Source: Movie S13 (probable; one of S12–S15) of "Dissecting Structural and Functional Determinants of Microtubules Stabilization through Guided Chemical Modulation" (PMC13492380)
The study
The authors make paclitaxel derivatives and test how microtubules stabilised by different compounds interact with motor proteins and Tau.

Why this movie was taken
It belongs to a cell-free test of single motors. Microtubules from porcine brain tubulin, stabilised with GMPCPP, paclitaxel, compound 1a or compound 1b (which one is not labelled), are fixed to glass in a flow chamber. Constitutively active human kinesin-1 (Kif5B 1-905-EGFP, 1.08 nM) is added with ATP. Dark lines are unlabelled microtubules seen by interference reflection, imaged once before the video; green is Kif5B-EGFP in TIRF. Single field, room temperature. The clock runs from 0 to 59 s over 149 frames, about 0.4 s apart. Scale bar 5 µm.

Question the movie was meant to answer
How do single kinesin-1 motors behave on these stabilised microtubules: how often do they land, how long do they stay, and how far and how fast do they move, if at all?

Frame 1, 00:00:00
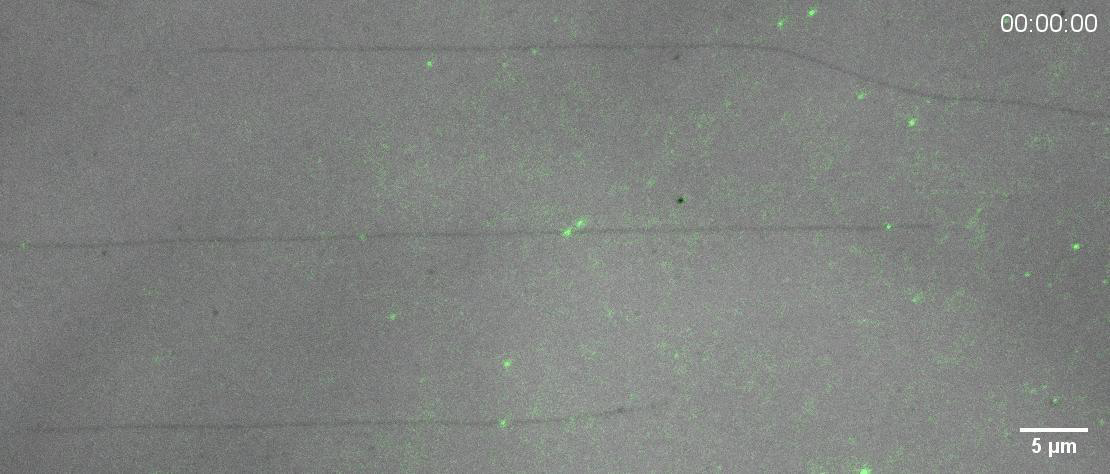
Each microtubule here is a tube of αβ-tubulin fixed to glass, a stabilised track on which kinesin-1 can walk. Kif5B works as a dimer: from other work, its two motor heads alternate, taking one 8 nm step per ATP toward the microtubule plus end, usually for about a micrometre before letting go. Ending the protein at residue 905 removes the tail segment that folds back to inhibit the heads, so motors should engage without cargo. The heads bind tubulin on the outer surface, whereas paclitaxel sits in a pocket inside the tube. The experiment therefore asks whether a stabiliser alters lattice structure enough to change landing, dwell time, run length or speed.

At this moment three long microtubules, two of them at least 65 µm, offer much more track than a typical run needs. Kif5B-EGFP is sparse, as expected at about 1 nM: a few spots lie on the lattice, including a bright one midway along the central microtubule with a second just off its edge. Many others lie away from any microtubule, probably motors stuck to glass, so chance overlap must be excluded. One frame cannot separate walking motors from stalled ones, and plus ends are unmarked; consistent directional movement would reveal polarity.

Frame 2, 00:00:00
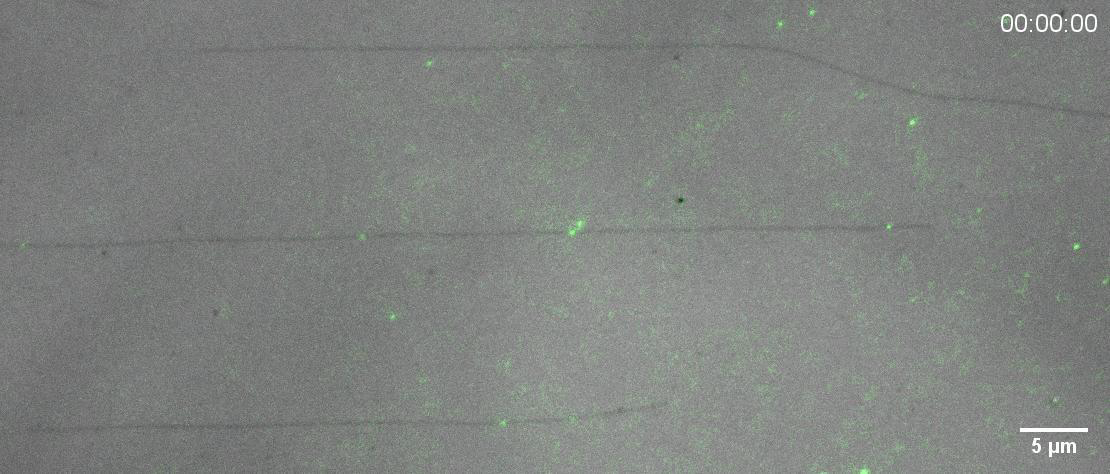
A Kif5B motor on the central microtubule is probably walking. The bright spot midway along the lattice shifts about 0.4 µm toward the nearer visible microtubule end, while the neighbouring spot just off the lattice stays put, so stage drift cannot explain the change. The clock still reads zero, so this took under a second and implies roughly 0.4–1 µm/s. That fits kinesin-1 in other assays, around 50 ATP-driven 8 nm steps. If the motion continues, that end is the plus end; one displacement does not settle it, since a motor could also release and rebind.

Other Kif5B spots on the central and lower microtubules have not moved, and could be stalled motors or motors caught on glass beside the track. A faint spot beside the upper microtubule is lost, through unbinding or GFP bleaching. A bright motor on bare glass between the central and lower microtubules drops to a faint remnant at the same place, as bleaching of one EGFP of a dimer would produce. A weak signal strengthens on the lower microtubule and may be a landing, but is near background.

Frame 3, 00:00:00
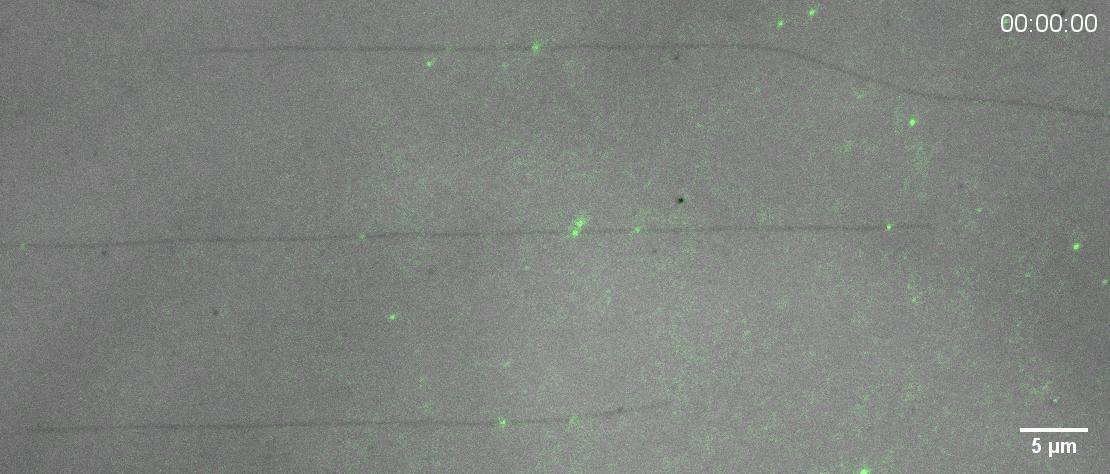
Two Kif5B motors have probably just landed from solution. One signal appears on the upper microtubule and another on the central one, about 4.5 µm ahead of the suspected walker. At kinesin-1 speeds no motor could cover that distance in about 0.4 s, so the second must be a separate binding event. The free heads probably met exposed tubulin and bound by releasing ADP, the usual first step of a run. Whether these motors walk, stall or fall off needs the next frames.

The earlier motor has advanced again, by about 0.2 µm in the same direction, while its off-lattice neighbour has not shifted. Two displacements the same way favour ATP-driven walking over random rebinding and support that end as the plus end, at roughly 0.5 µm/s, though each step is near the localisation limit.

The weak signal on the lower microtubule persists in place, making a bound motor more likely than noise, but one that is not walking. The other lattice spots also stay put.

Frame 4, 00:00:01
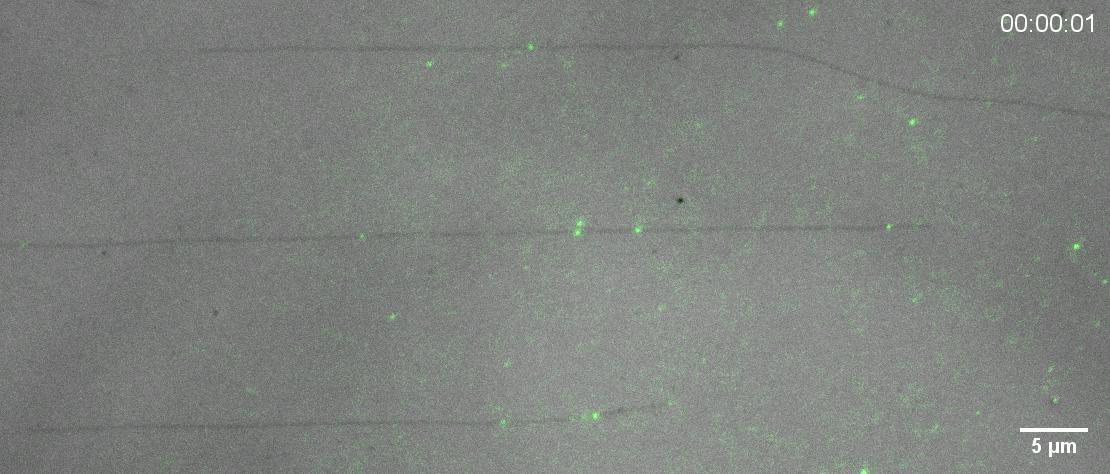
A new Kif5B motor has probably landed on the lower microtubule. Its bright signal lies about 1.7 µm from the earlier weak one, which would need roughly 4 µm/s, several times kinesin-1's usual speed, so this is unlikely to be one motor walking. A fainter haze beside it leaves the weak motor's fate unclear.

The suspected walker on the central microtubule gains perhaps another 0.2 µm the same way while its off-lattice neighbour holds still, strengthening the case for ATP-driven stepping. The motor ahead of it remains bound and is now brighter, confirming the landing, but it has barely moved; it may be stalled or only starting.

On the upper microtubule, the recent arrival's signal sharpens and sits about 0.5 µm along in the opposite direction. If that is walking, this microtubule was fixed with opposite polarity, as random attachment allows. The diffuse starting signal makes the roughly 1 µm/s estimate weak, and rebinding remains possible.

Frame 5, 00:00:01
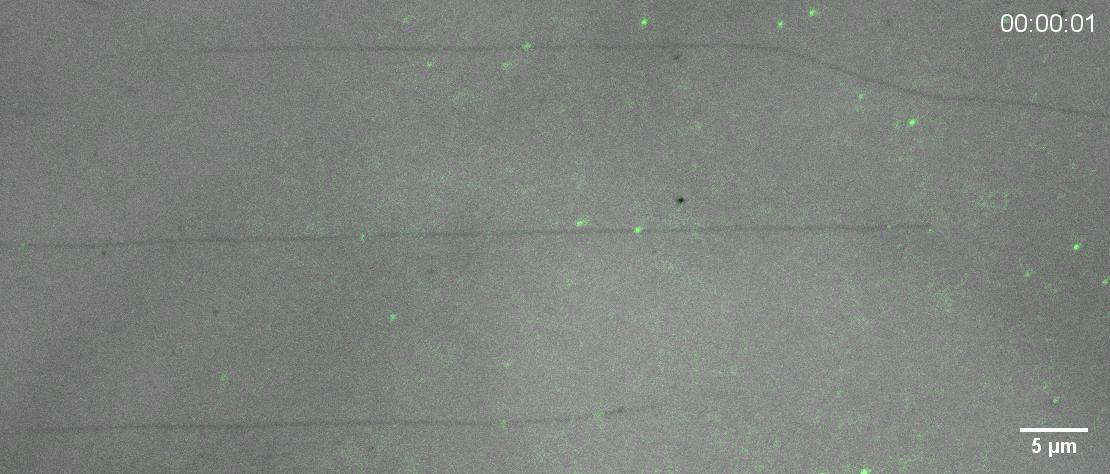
The suspected Kif5B walker on the central microtubule has probably ended its run. Its signal vanishes from the lattice within one interval while the off-lattice neighbour stays, after roughly 0.8 µm in about 1.2 s, or 0.6–0.7 µm/s. Both heads letting go would explain this, and the run is a minimum because its start was not seen. Bleaching of the last EGFP would look the same. The motor ahead remains bound without advancing, which now favours a stall over a delayed start.

On the upper microtubule, the recent arrival gains about another 0.3 µm in its original direction, near 0.8 µm/s, while spots on nearby glass stay fixed. Two displacements the same way strengthen the case for walking and for opposite polarity.

The lower microtubule's recent arrival loses most of its signal, leaving faint fluorescence nearby: a brief encounter ending in release, or partial bleaching. Its weaker neighbour persists without walking.

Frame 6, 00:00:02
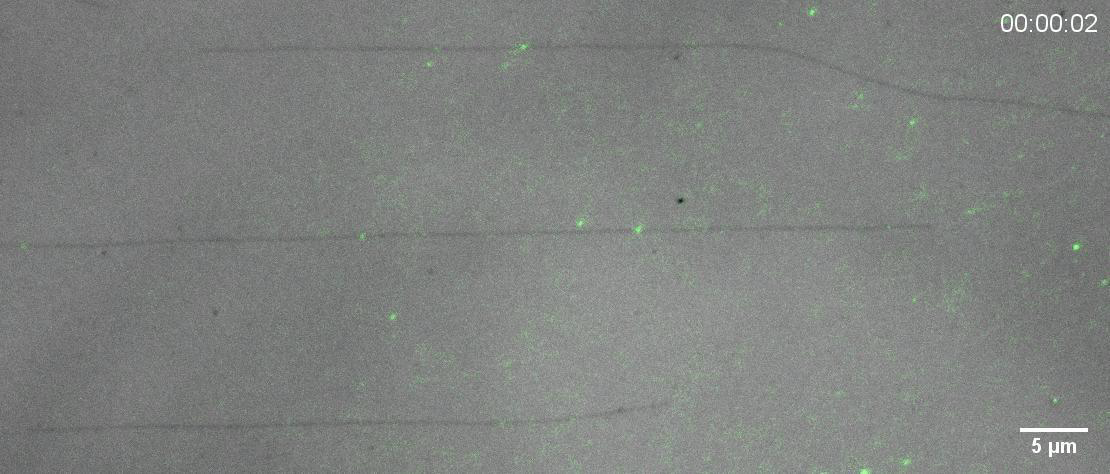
The Kif5B motor on the upper microtubule is probably still walking. It gains roughly another 0.2–0.3 µm in the same direction, while a stuck spot on nearby glass holds its place. A third displacement the same way brings the total to about 1 µm in some 1.2 s, near 0.8 µm/s. Its two heads have probably taken over a hundred alternating steps without both letting go, so this stabilised lattice appears to support a run of ordinary kinesin-1 length. Random rebinding is now a poor explanation.

On the central microtubule, the bright motor again does not advance, so it is bound but not stepping productively, perhaps because a head is inactive or it is caught on the glass.

The lower microtubule loses its remaining weak signals, consistent with release after about a second. However, two bright spots on bare glass also vanish, so bleaching or detachment from glass is occurring too, and disappearance alone cannot time unbinding from tubulin.

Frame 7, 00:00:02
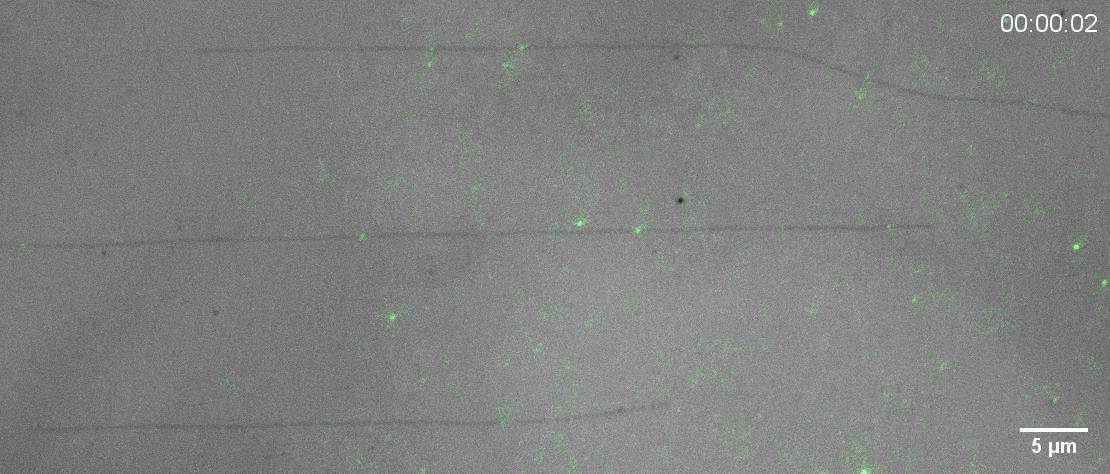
The Kif5B motor on the upper microtubule is probably still walking, though this step is small. Its signal shifts only about 0.2 µm further the same way and dims, giving a run of roughly 1.0–1.2 µm in 1.6 s. The apparent slowing is within localisation error, so it does not show that ATP-driven stepping has changed.

On the central microtubule, another Kif5B about 3 µm short of the putative plus end brightens again without moving. It was already bright at this place in the first frames and dimmed about 1 s ago, so it is a held motor with a fluctuating signal rather than a new landing. The stalled motor farther back keeps its position but loses brightness, which could mean one of the dimer's two EGFPs has bleached, or simple intensity fluctuation.

A weak signal on the upper microtubule, well ahead of the walker, may be a landing but is too faint to call. A bright motor on bare glass near that microtubule disappears, again showing signal loss without tubulin release.

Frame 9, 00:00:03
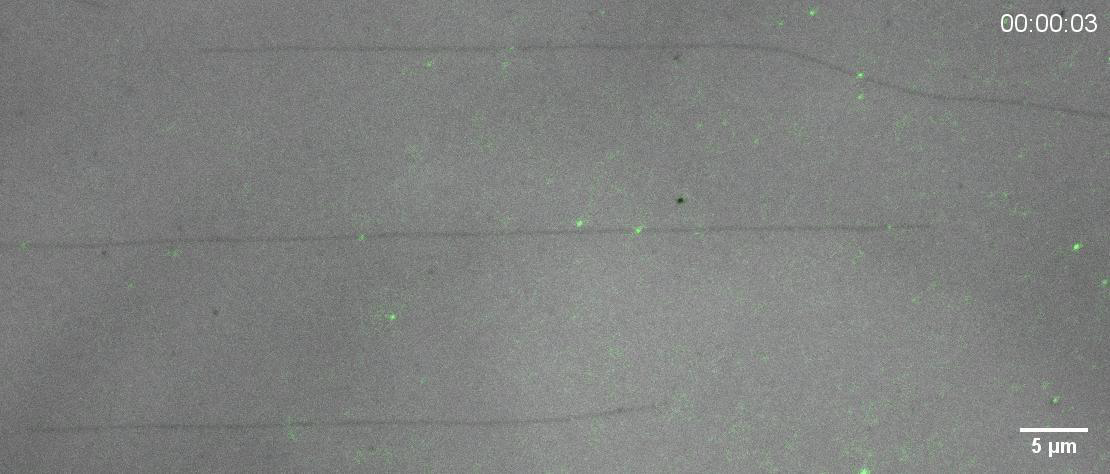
A Kif5B motor has probably landed on the sloping part of the upper microtubule and started walking. Its compact signal brightens on the lattice and shifts about 0.5 µm within roughly 0.8 s, while the spot on glass just beside it holds still. The direction matches the earlier walker's, as expected if both read the same tubulin polarity, but the displacement is still small.

The earlier upper walker has probably continued while losing EGFP signal. It nearly disappears for one frame, and a faint spot then lies on the lattice about 0.9 µm farther on. That is where steady stepping would have put it, for about 1.9 µm in 2.4 s, near 0.8 µm/s. A replacement motor is possible but less simple. The dimming could be bleaching of one EGFP, so a fading signal need not mean a run has ended. The possible landing ahead of it is gone.

On the central microtubule, the stalled motor dims and then brightens again in place, so its earlier dimming was probably fluctuation rather than permanent bleaching of one EGFP. It remains bound without productive stepping.

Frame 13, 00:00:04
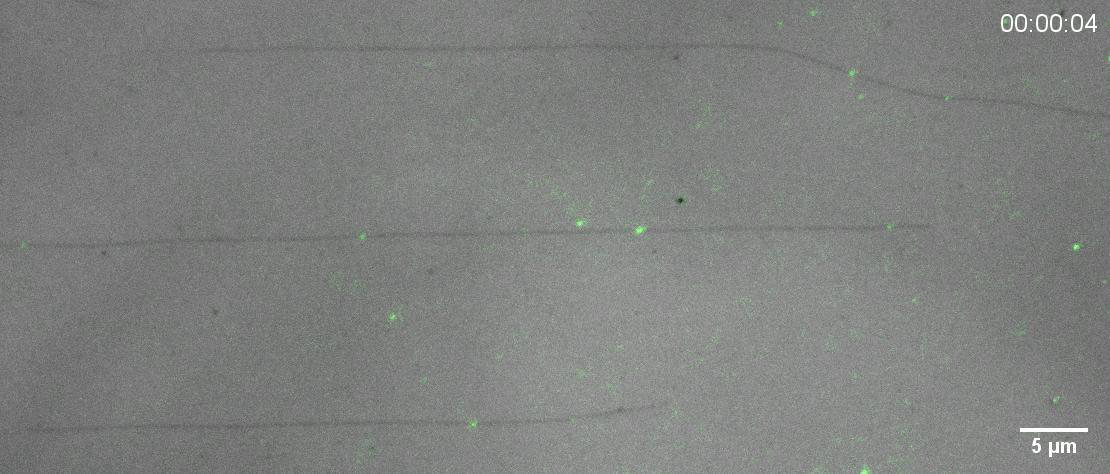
A Kif5B motor has probably landed on the lower microtubule and begun walking. Its signal appears about midway through this interval and advances roughly 0.6 µm in about 0.8 s toward the bent end, while spots on glass stay put. That is around 0.7 µm/s, similar to the earlier walkers, and makes the bent end the likely plus end. The brief binders seen earlier on this microtubule therefore do not mean its lattice is unable to support stepping.

The motor on the sloping part of the upper microtubule continues in its original direction, supporting the walking interpretation. It covers about 0.5 µm in the first 0.8 s, then barely moves but stays bound. This may be a pause; an obstacle or a wait between ATP-driven steps could explain it, but two short intervals cannot say which.

On the central microtubule, the stalled motor's signal becomes brighter and slightly elongated, possibly because a second Kif5B has bound beside it. Its shift of 0.1–0.2 µm is too small to call restarted stepping.

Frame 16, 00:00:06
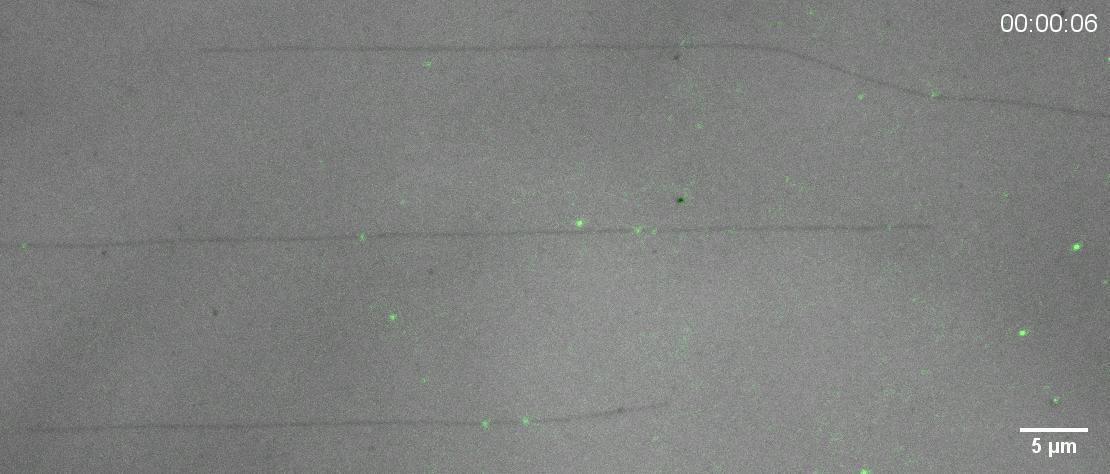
Two Kif5B motors on the same lattice are now behaving differently. The elongated signal on the central microtubule resolves into two: one motor stays put while the other pulls ahead by about 1.2 µm, at roughly 0.7 µm/s toward the putative plus end. This supports the earlier suggestion that a second motor had bound beside the stalled one. Because it walks away freely, the tubulin just ahead is probably intact, and the stall more likely lies with the motor itself or its contact with the glass.

The walker on the lower microtubule keeps a steady pace, covering another 0.9 µm in 1.2 s, for at least 1.5 µm in total. Another Kif5B lands about 3 µm ahead of it and has not clearly moved yet.

On the upper microtubule, the paused motor never resumes before its signal disappears, through release or bleaching. A fainter one farther along probably walks about 0.9 µm in that microtubule's usual direction. A new arrival near the bend nearly vanishes within one interval, suggesting a brief encounter.

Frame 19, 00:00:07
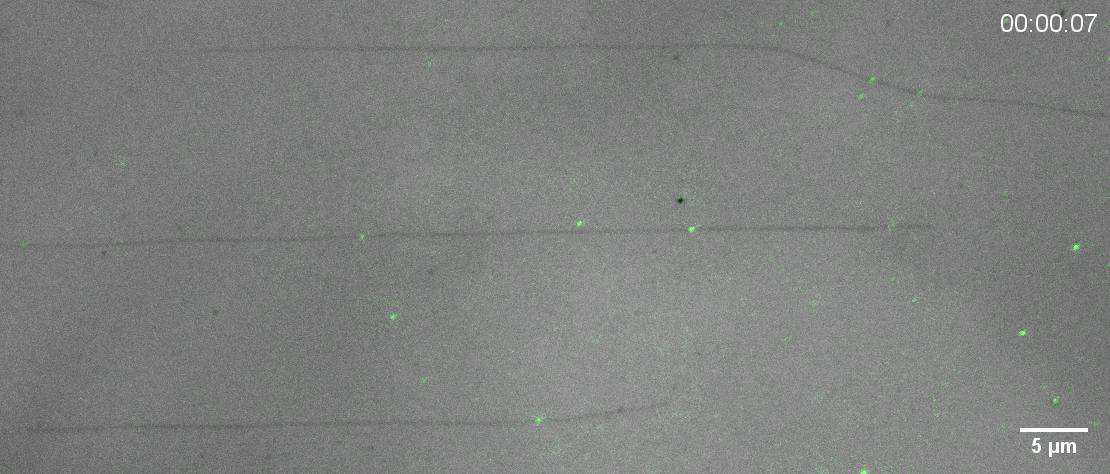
Kif5B motors are turning over quickly on the lattice, with landings, one clear run and several losses in little over a second. On the lower microtubule the motor that had just landed now walks, advancing about 0.3 µm in each interval, roughly 1 µm in all at 0.8 µm/s toward the bent end. That even pace fits continuous ATP-driven stepping. The motor behind it gains another 0.3 µm and then disappears, so its run reached at least 1.8 µm before release or bleaching.

On the central microtubule the walker disappears first, then the stalled motor, after nearly 6 s bound. A bright signal appears about 4 µm beyond the stall site, too far for either motor to have walked, so it is probably a new landing; it has barely moved since.

On the upper microtubule the faint walker probably gains another 1 µm while dimming, and a new Kif5B lands behind it on the slope's lower-numbered neighbours of track, well clear of it. It shifts about 0.5 µm in 0.8 s in that lattice's usual direction, so it is probably walking too.

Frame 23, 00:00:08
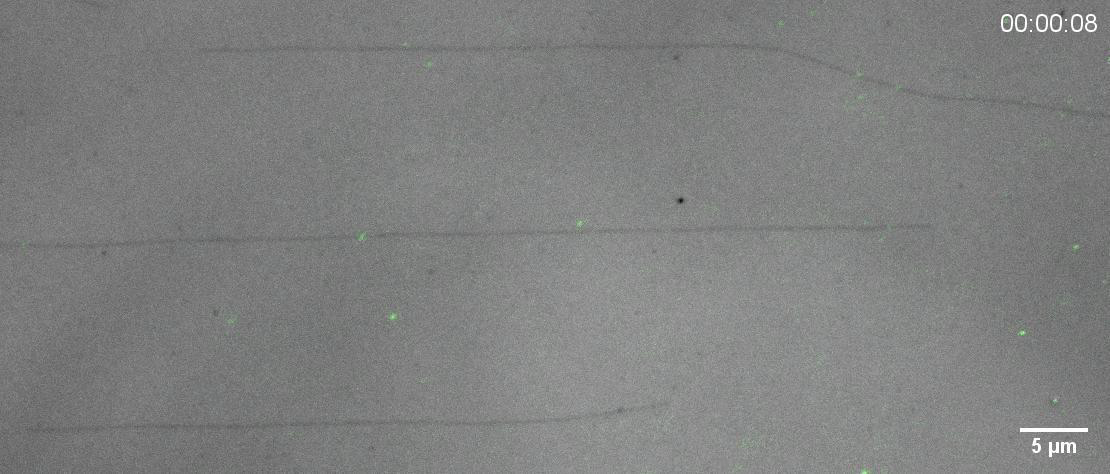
Two Kif5B motors complete runs of ordinary kinesin-1 length and then lose contact or fluorescence. On the central microtubule, the new arrival that had barely moved now walks about 0.9 µm in 1.2 s toward the putative plus end, while its off-lattice neighbour stays put. So it was slow to start, not stalled like its predecessor.

On the lower microtubule, the established walker adds another 1 µm, for about 2 µm in total at a steady 0.8 µm/s. That is probably some 250 ATP-driven steps.

Both signals are gone by the end of this interval, with several micrometres of track still ahead, so neither motor ran off an end. Several glass-bound spots dim but persist, arguing against a whole-field loss of signal. Release of both heads is likely, though the central motor faded first, which leaves bleaching open.

On the upper slope, the recent arrival, faint at times, probably moves about 1.1 µm in that lattice's usual direction, supporting its opposite polarity.

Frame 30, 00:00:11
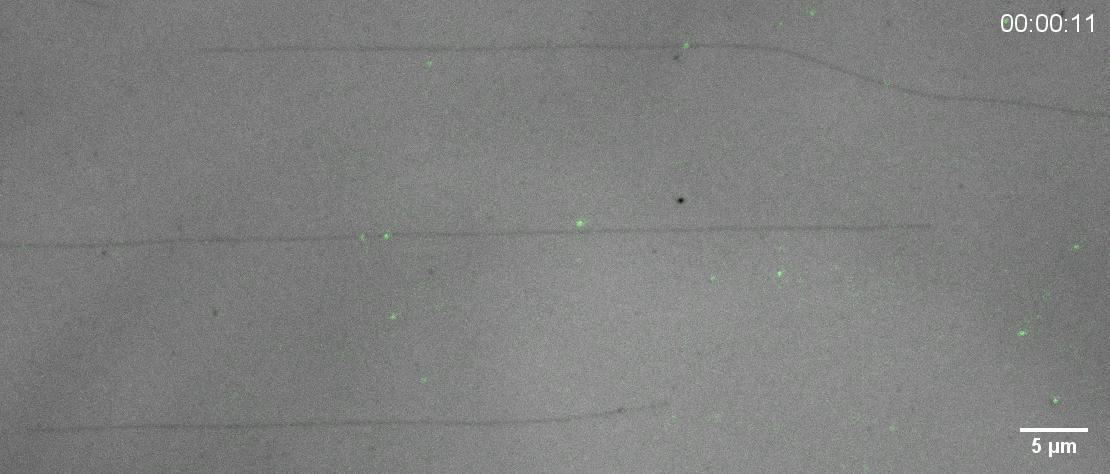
Kif5B motors on each microtubule keep heading the same way, as expected if each run reads the lattice's fixed tubulin polarity. On the upper slope two motors about 3 µm apart walk in step, each covering about 0.5 µm in 0.8 s while a spot stuck on nearby glass holds still. After both signals are lost, another motor appears on the same stretch and gains about 0.6 µm in that direction. Two other arrivals farther along also shift that way, so opposite polarity to the other microtubules is now well supported.

On the lower microtubule a new motor advances about 1 µm toward the bent end in 1.2 s, near 0.8 µm/s, then releases or bleaches.

On the central microtubule one motor stays put throughout, while another lands about 1.5 µm ahead and shifts 0.3 µm toward the putative plus end, probably starting a run. The faint motor 3 µm short of that end has held essentially one position since the start and now fades from view, so it was probably stuck there rather than about to step.

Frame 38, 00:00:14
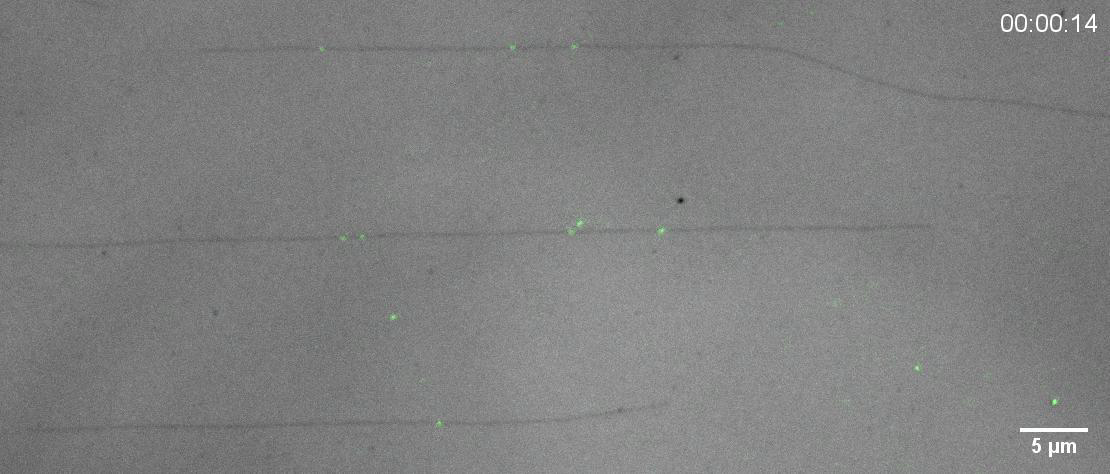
Kif5B motors are still landing and stepping on all three microtubules, and the clearest run is on the upper one. A bright motor appears there and covers about 1.3 µm in 1.6 s in that lattice's usual direction. This steady 0.8 µm/s is some 160 probable 8 nm steps, and the motor is still bound. Two other signals on the same track are too new for their motion to be judged. On the slope, the earlier arrival adds up to about 1 µm the same way before fading.

On the central microtubule the motor that had just started advances slightly, then is lost through release or bleaching, while the stationary one behind it persists. Two later arrivals walk toward the putative plus end, one gaining about 0.3 µm in 0.4 s and the other about 0.7 µm in 0.8 s. The second lies about 1.4 µm behind the stationary motor and could soon meet it as an obstacle. Another Kif5B has just appeared on the lattice beside the off-lattice neighbour.

On the lower microtubule one motor stays near the bend for about 0.4 s, barely shifting before its signal goes; a later arrival farther back moves about 0.7 µm in 0.8 s toward the bent end, consistent with earlier polarity.

